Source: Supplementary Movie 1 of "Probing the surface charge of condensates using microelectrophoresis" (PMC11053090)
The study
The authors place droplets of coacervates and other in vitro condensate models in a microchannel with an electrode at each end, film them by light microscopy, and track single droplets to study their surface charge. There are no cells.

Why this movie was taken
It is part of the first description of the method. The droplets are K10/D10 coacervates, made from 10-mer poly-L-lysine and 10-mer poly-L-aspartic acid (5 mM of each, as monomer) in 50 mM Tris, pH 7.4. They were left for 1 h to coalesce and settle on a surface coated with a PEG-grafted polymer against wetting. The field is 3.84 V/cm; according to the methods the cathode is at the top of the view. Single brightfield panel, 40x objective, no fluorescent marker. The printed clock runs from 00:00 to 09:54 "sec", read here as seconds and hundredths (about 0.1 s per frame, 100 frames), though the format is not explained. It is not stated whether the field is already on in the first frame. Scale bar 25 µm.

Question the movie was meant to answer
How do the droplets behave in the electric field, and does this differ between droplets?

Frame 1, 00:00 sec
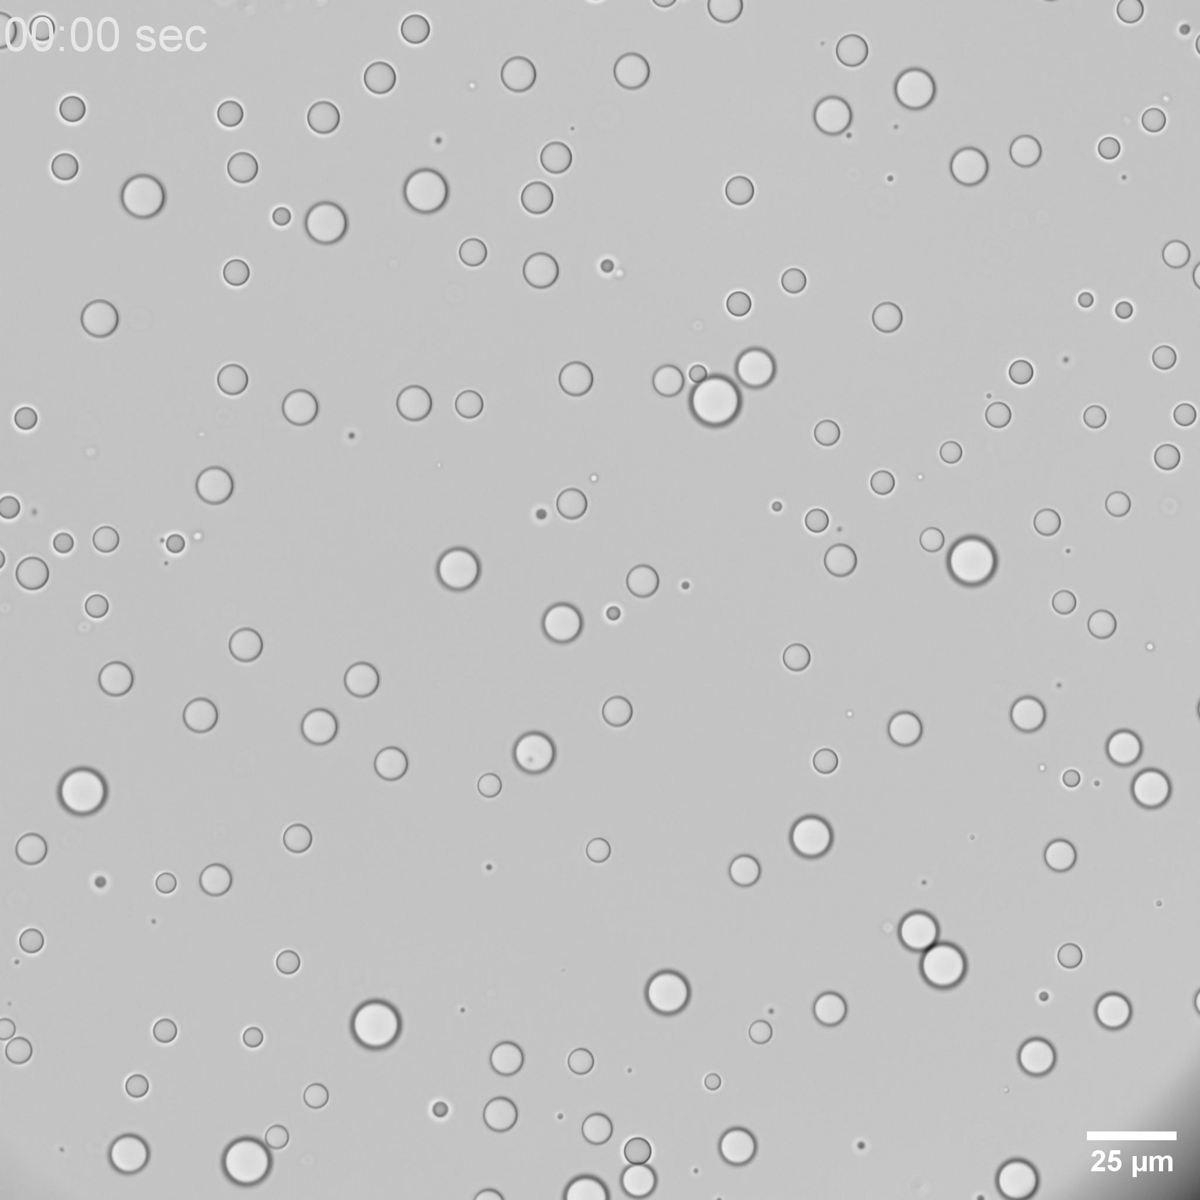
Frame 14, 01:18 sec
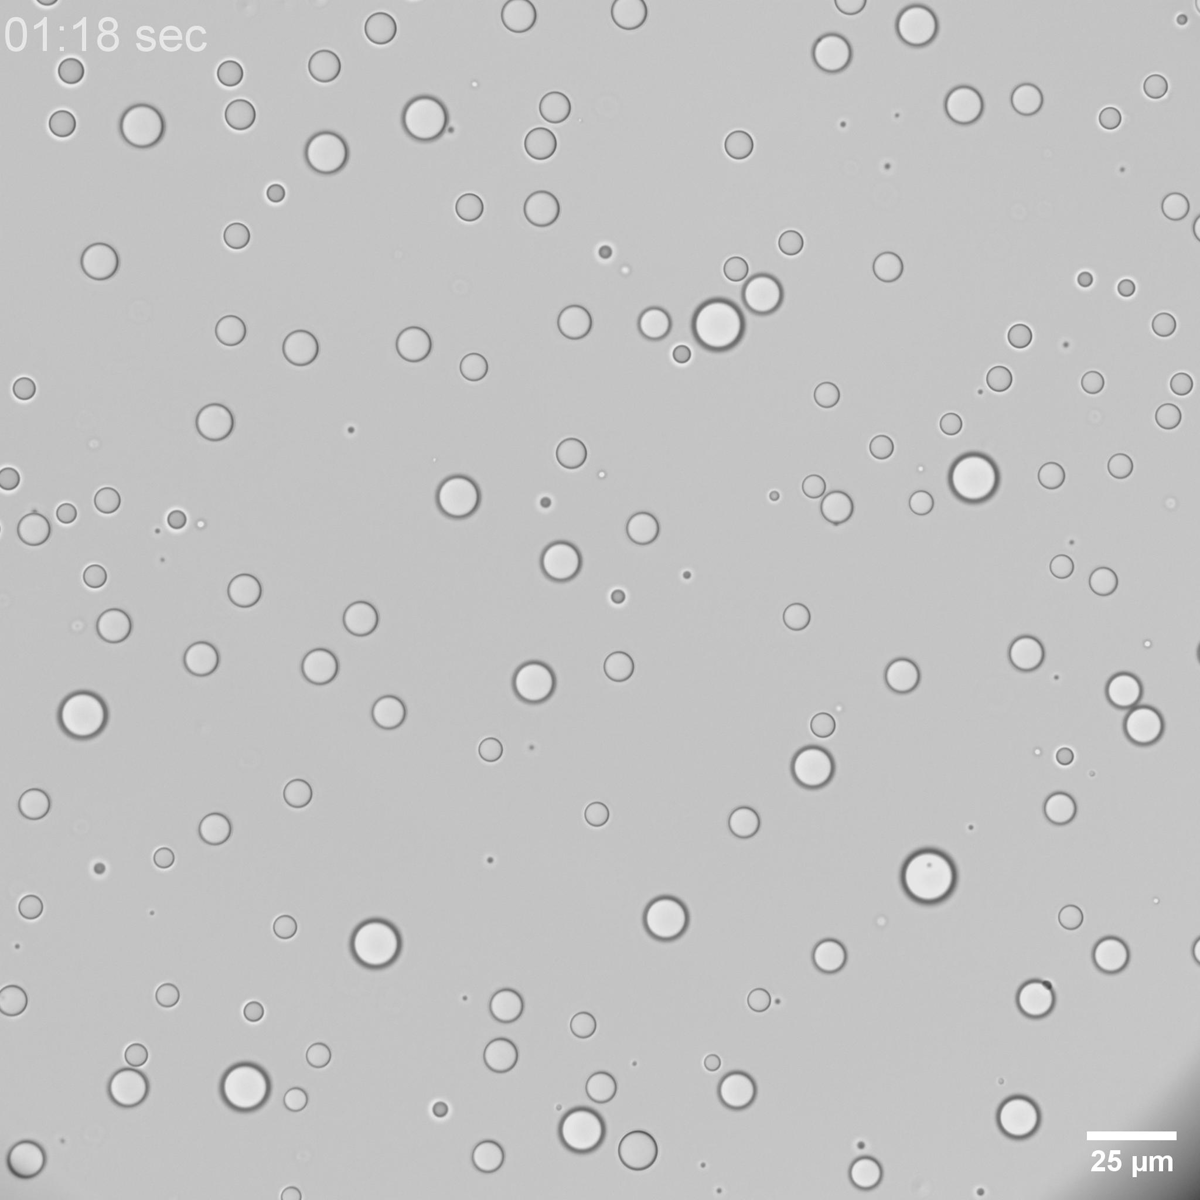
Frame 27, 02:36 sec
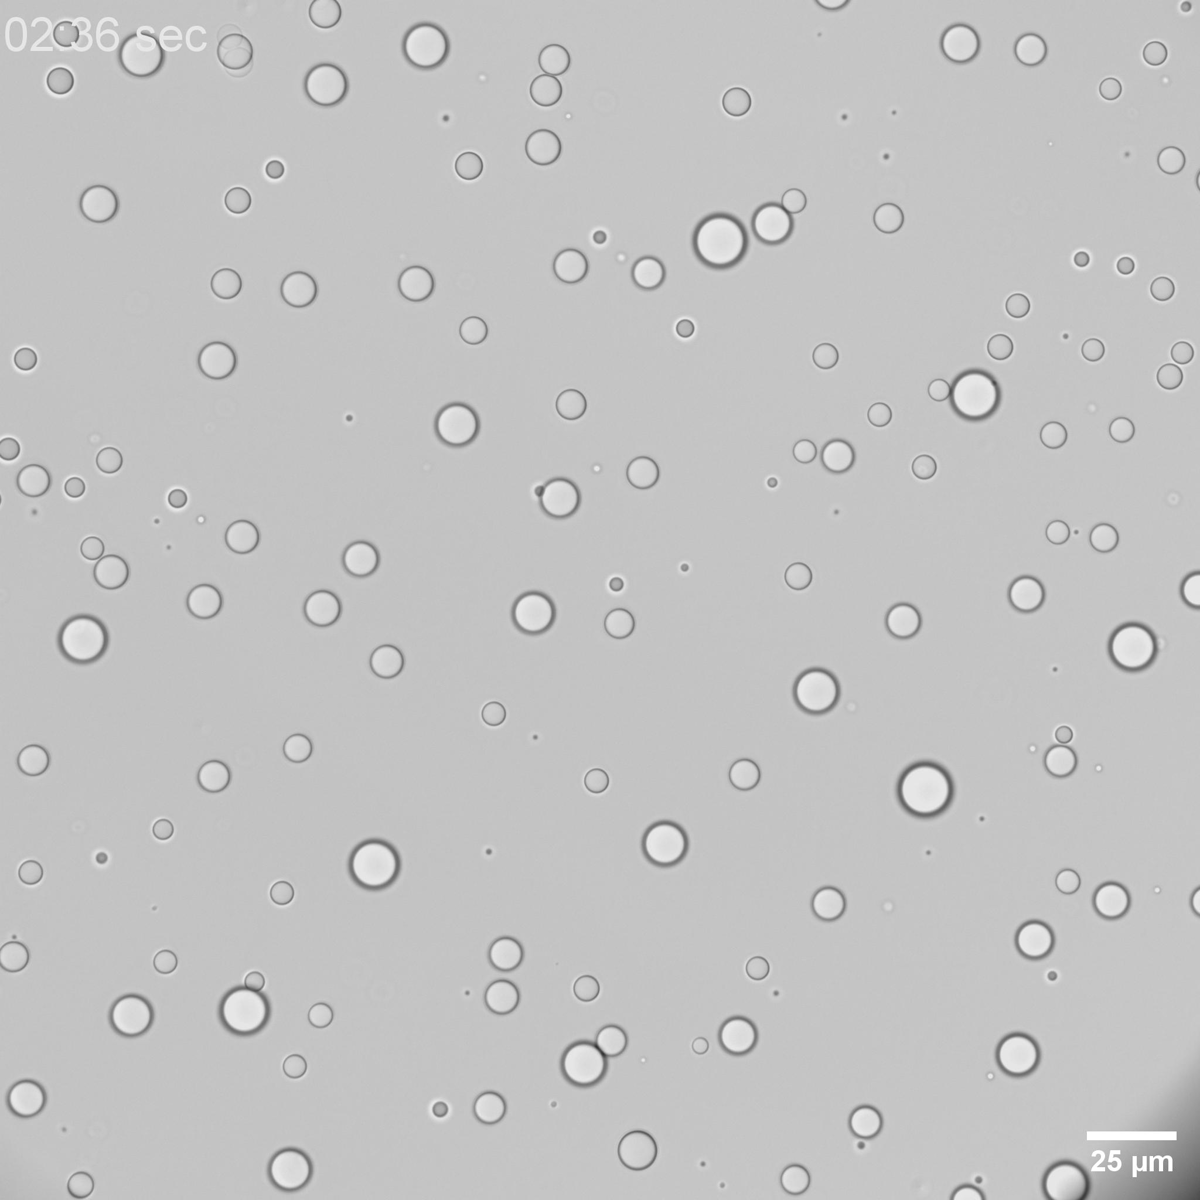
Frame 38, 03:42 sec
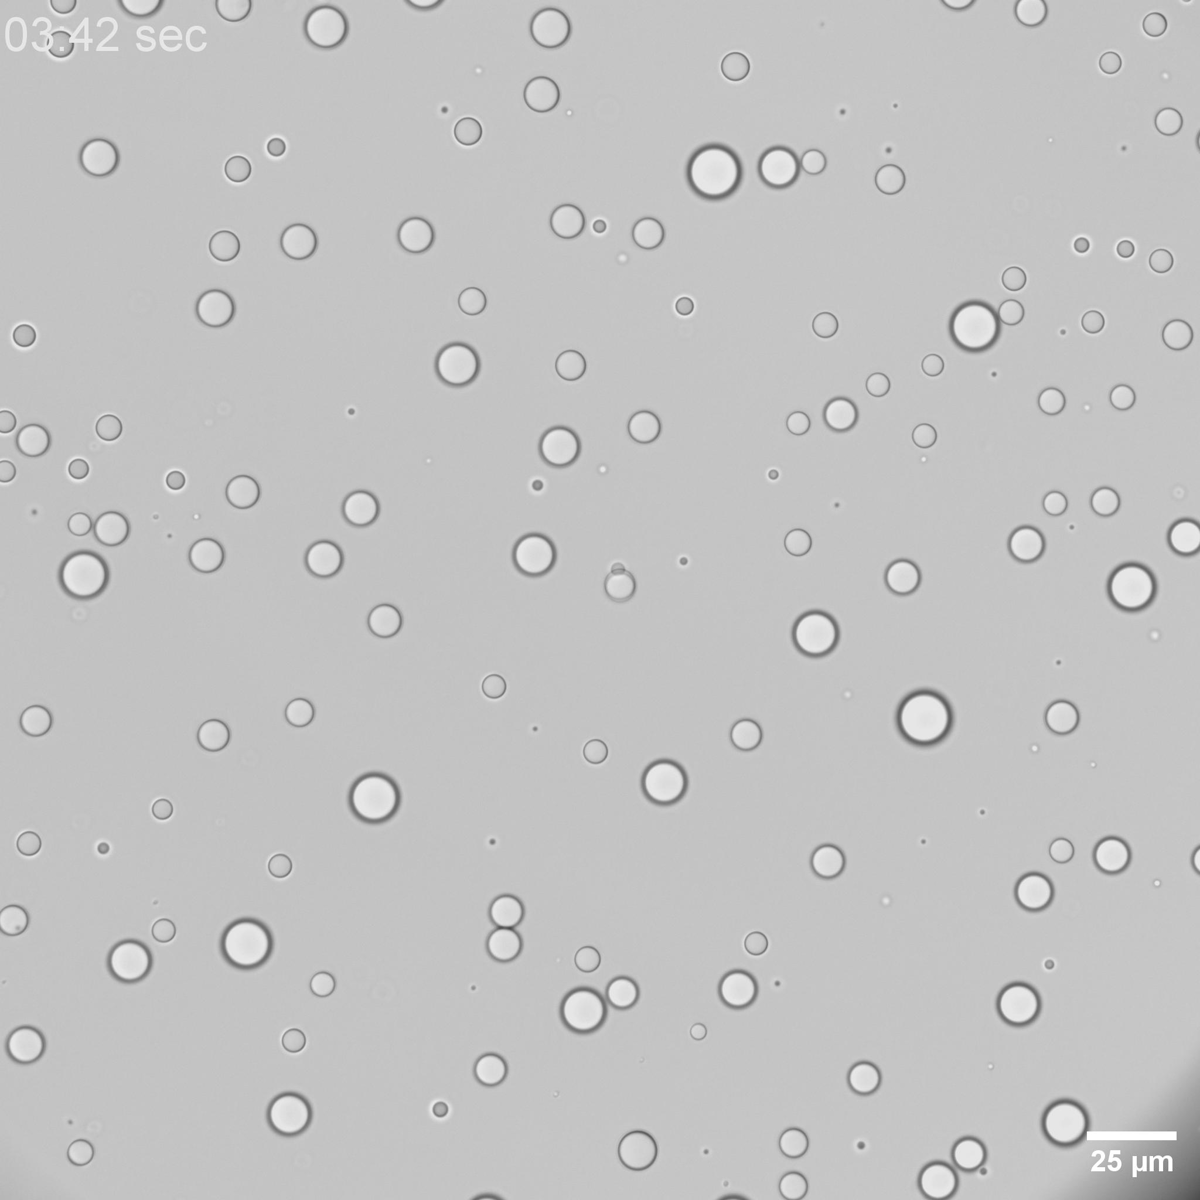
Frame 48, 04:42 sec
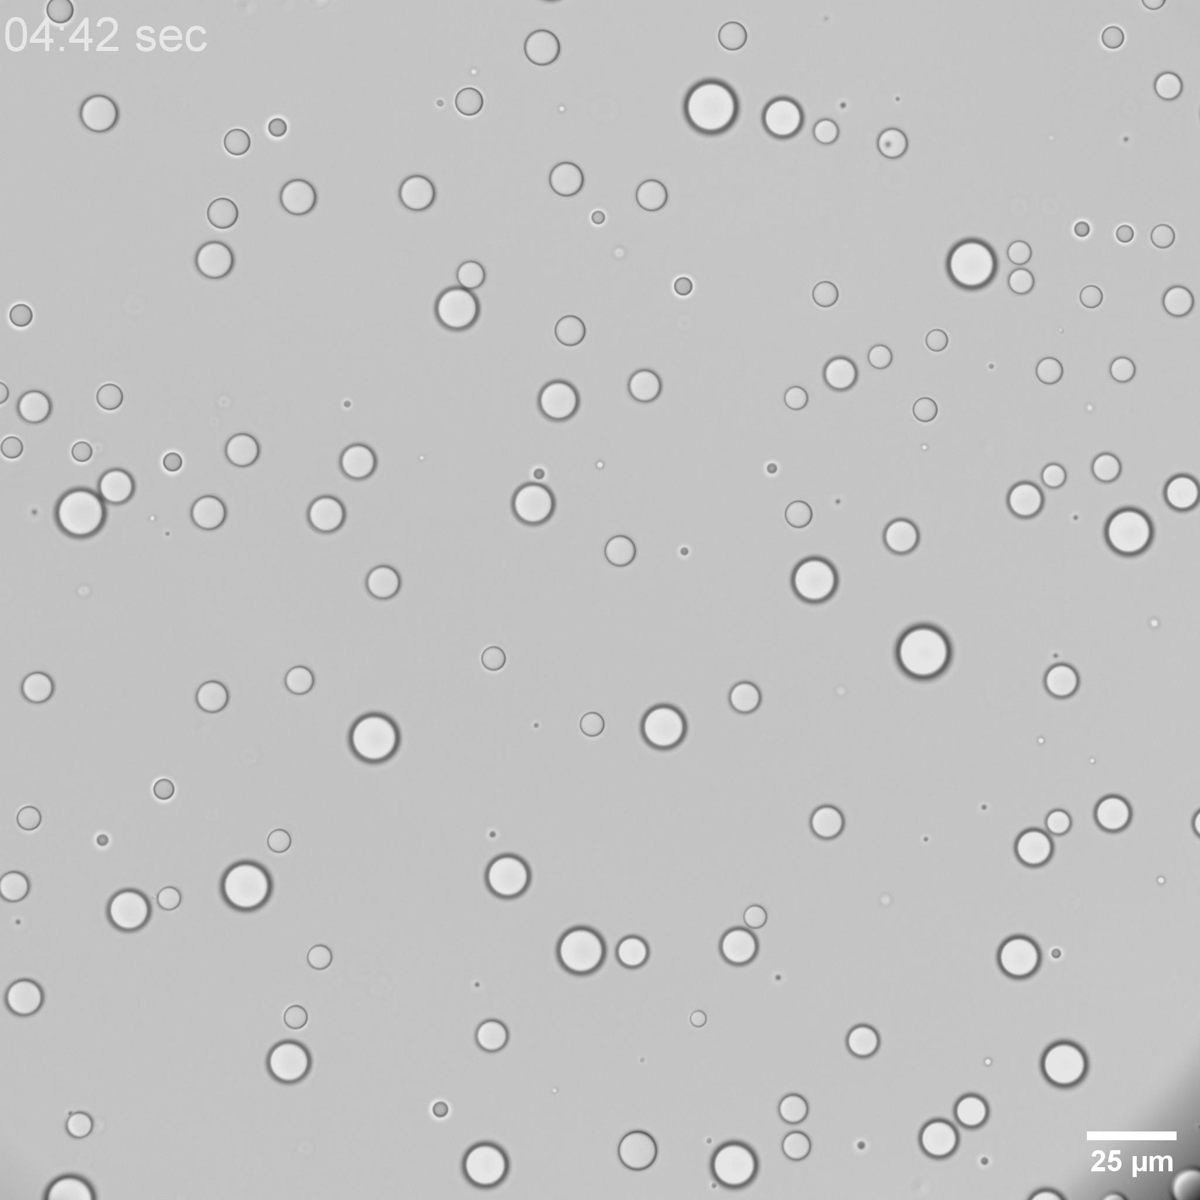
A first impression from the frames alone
Contact angle to the field sorts fusion from escape. Seen: in the earlier tracking, 27 of 29 fusions began within about 21° of the field axis, while 24 contacts that did not fuse began at 25° or more. Some off-axis contacts lasted longer (about 1–2 s) than aligned contacts that fused (about 0.1–0.8 s). Contact time alone therefore does not set the outcome. Inference: either axial pressing by the faster droplet thins the buffer film, or field-induced dipoles attract aligned droplets and repel side-by-side ones. Such a sharp angular cutoff is not part of the background. If it is real, the electric field selects which condensates coarsen.

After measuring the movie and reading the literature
Head-on condensate droplets fuse; most glancing ones escape
In one movie of liquid peptide droplets drifting in a weak electric field, all 23 filmed contacts that ended in merging began within 29 degrees of the field direction and the 6 that did not merge began beyond it, and droplets passing side by side pushed each other apart; the cause was not tested directly.

These droplets are coacervates, liquid models of cellular condensates, drifting toward the cathode. Larger ones drift faster, so they catch smaller ones ahead. The first reader noticed that nearly head-on encounters end in fusion and slanted ones do not. I re-tracked the movie to test this. There is one movie, one field and no field-free control, so the cause cannot be tested here, only the pattern.

The sorting is there, with corrected numbers. Among contacts whose start was filmed, 23 of 23 fusions began within 29 degrees of the field and 6 of 6 escapes began at 29 to 43 degrees. Volumes add up for 21 of those 23. Neither size ratio nor size difference separates the groups. Fusing contacts last 0.2-0.5 s, escaping ones 0.7-1.2 s, so lack of time is not why slanted pairs escape. But the cut is not a law: its margin is 0.4 degrees, it blurs at other gap thresholds, and two pairs of nearly equal size fused at 34 and 42 degrees after longer contact. Most 'non-fusing contacts' originally counted were near misses.

The escapes hold a clue. Spheres merely sliding past each other should stay in touch until side by side. Here 7 of 7 parted at 55-66 degrees, and the small droplet was pushed aside. Side-by-side pairs separate both ahead of and behind the equator, unlike an interaction linear in the field. The sideways speed grows as about the cube of the neighbour's radius, hardly depends on the droplet's own, and falls as about the inverse square of distance (39 pairs). That fits flow pumped by the neighbour, not a mutual dipole force, which would make the larger droplet recoil twice as fast as seen.

Some measurements do not fit a simple pumped flow. Attraction along the field is weak, the angular pattern changes sign near 34 rather than 55 degrees with a modest fit, and tracer specks in front moved outward. A simulation with the measured flow reproduces the early parting but no fusion cut at 29 degrees. The final step, film rupture under near-axial pressing, is therefore inference; gaps below about 0.3 um are not resolved.

Orientation-dependent attraction and repulsion of stabilised coacervates is known in AC fields, explained as dipoles (PMC9372540), and similar pumped flows around solid particles (PMC10558450). The source paper says only that some droplets coalesced; a reviewer noticed collisions without fusion and the reply did not pursue it. New here are the angle count and the size law, for K10/D10 at 3.84 V/cm only.

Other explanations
A. Plain pressing and sliding of unequal droplets, no long-range interaction. For: drift differences of about 5 um/s supply the approach; contact angle follows from sideways offset. Against: predicts contact to 90 deg, while 7 of 7 escapes parted at 55-66 deg, and near misses were pushed outward. As sole cause 0.1; as contributor near certain.

B. Mutual induced-dipole (Maxwell) forces, the first reader's second option. For: side-by-side repulsion. Against: equal and opposite forces predict 1.01 um/s recoil of the larger droplet; measured 0.45+/-0.08, a^3 flow predicts 0.42 (39 pairs); ideal-conductor dipoles give 0.02-0.11 um/s. As main long-range cause 0.05. A field effect inside the last unresolved film: 0.25 as contributor.

C. Contact time. Against: escaping contacts are about 5 times longer. For: two near-equal pairs fused at 34 and 42 deg after >=0.5 and >=1.1 s, so slow, long contacts can fuse off axis. Contributor.

D. Resolution. Gap error 0.2-0.3 um; minimum gaps overlap (fusing -0.2 to 0.33, escaping 0.01 to 0.26 um), so oblique pairs may never have been as close. 0.2 that this explains the apparent sharpness.

E. Field-independent repulsion (charge) plus sliding. For: the fit needs an isotropic repulsive part. Against: range of several um in 50 mM buffer, R^3 partner law. 0.05.

F. Electro-osmosis or wall adhesion. Uniform flow cannot give orientation-dependent pair motion; adhesion spots would not follow R^3/r^2. Low.

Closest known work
NEAREST: PMC9372540 (opened; PNAS 2022). Same: coacervate droplets attract when their line is within 55 deg of the field and repel beyond it; internal electrohydrodynamic flow. Differs: 100 kHz AC, 18-45 V/cm, deionised water, droplets stabilised so that they chain and rarely fuse; dipole explanation; no fusion-by-angle count. Left as new: the count of fusing and escaping contacts by angle in DC drift, and the R^3/r^2 size law that disfavours dipoles.

PMC10558450 (opened). Same: flow in along the field and out at the equator, attracting aligned and repelling side-by-side neighbours. Differs: solid silica, AC, low salt, no fusion.

PMC4756681 (opened; polylysine/DNA coacervates). Field-induced vacuoles, movement and fusion at 50-70 V/cm; passages read give no pair orientation.

PMC8755840 (found, a check, not opened): dipole repulsion suppresses coalescence of droplets on a liquid-infused surface.

PMC7570392 (found, a check, not opened): collision parameter in drop coalescence in oil.

Searches 17, 18, 28-30, 32, 33, 36 found no paper sorting condensate fusion by contact angle in a DC field. Subscription literature was not searchable.

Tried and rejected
Rejected: 6 s per frame (methods give 0.1 s); size ratio and size difference as sorting variables; dipole force as long-range cause.

Went against or failed to support my reading: angular zero at 34 deg instead of 55 and R2 of 0.35; overlap of fusing and escaping angles at other thresholds; off-axis fusions at 34 and 42 deg; simulation gives no fusion cut; dark specks as tracers moved outward in front of large droplets (+0.6+/-0.25 um/s at 3-6 um), not inward, although outward beside (+0.8+/-0.4) and inward behind, height unknown; droplets show almost no lateral convergence in front at gaps below 4 um (+0.14+/-0.22, -0.16+/-0.13).

Weak support only: near-equal aligned pairs close at an excess of 1.9+/-0.3 um/s (3 pairs). The odd (field-linear) term was small with an interval that includes zero.

Excluded as censored by the end or edge of the movie: 145/118, 121/96, 71/107. Frame duplication was checked only by frame-to-frame differences, which never fall near zero.

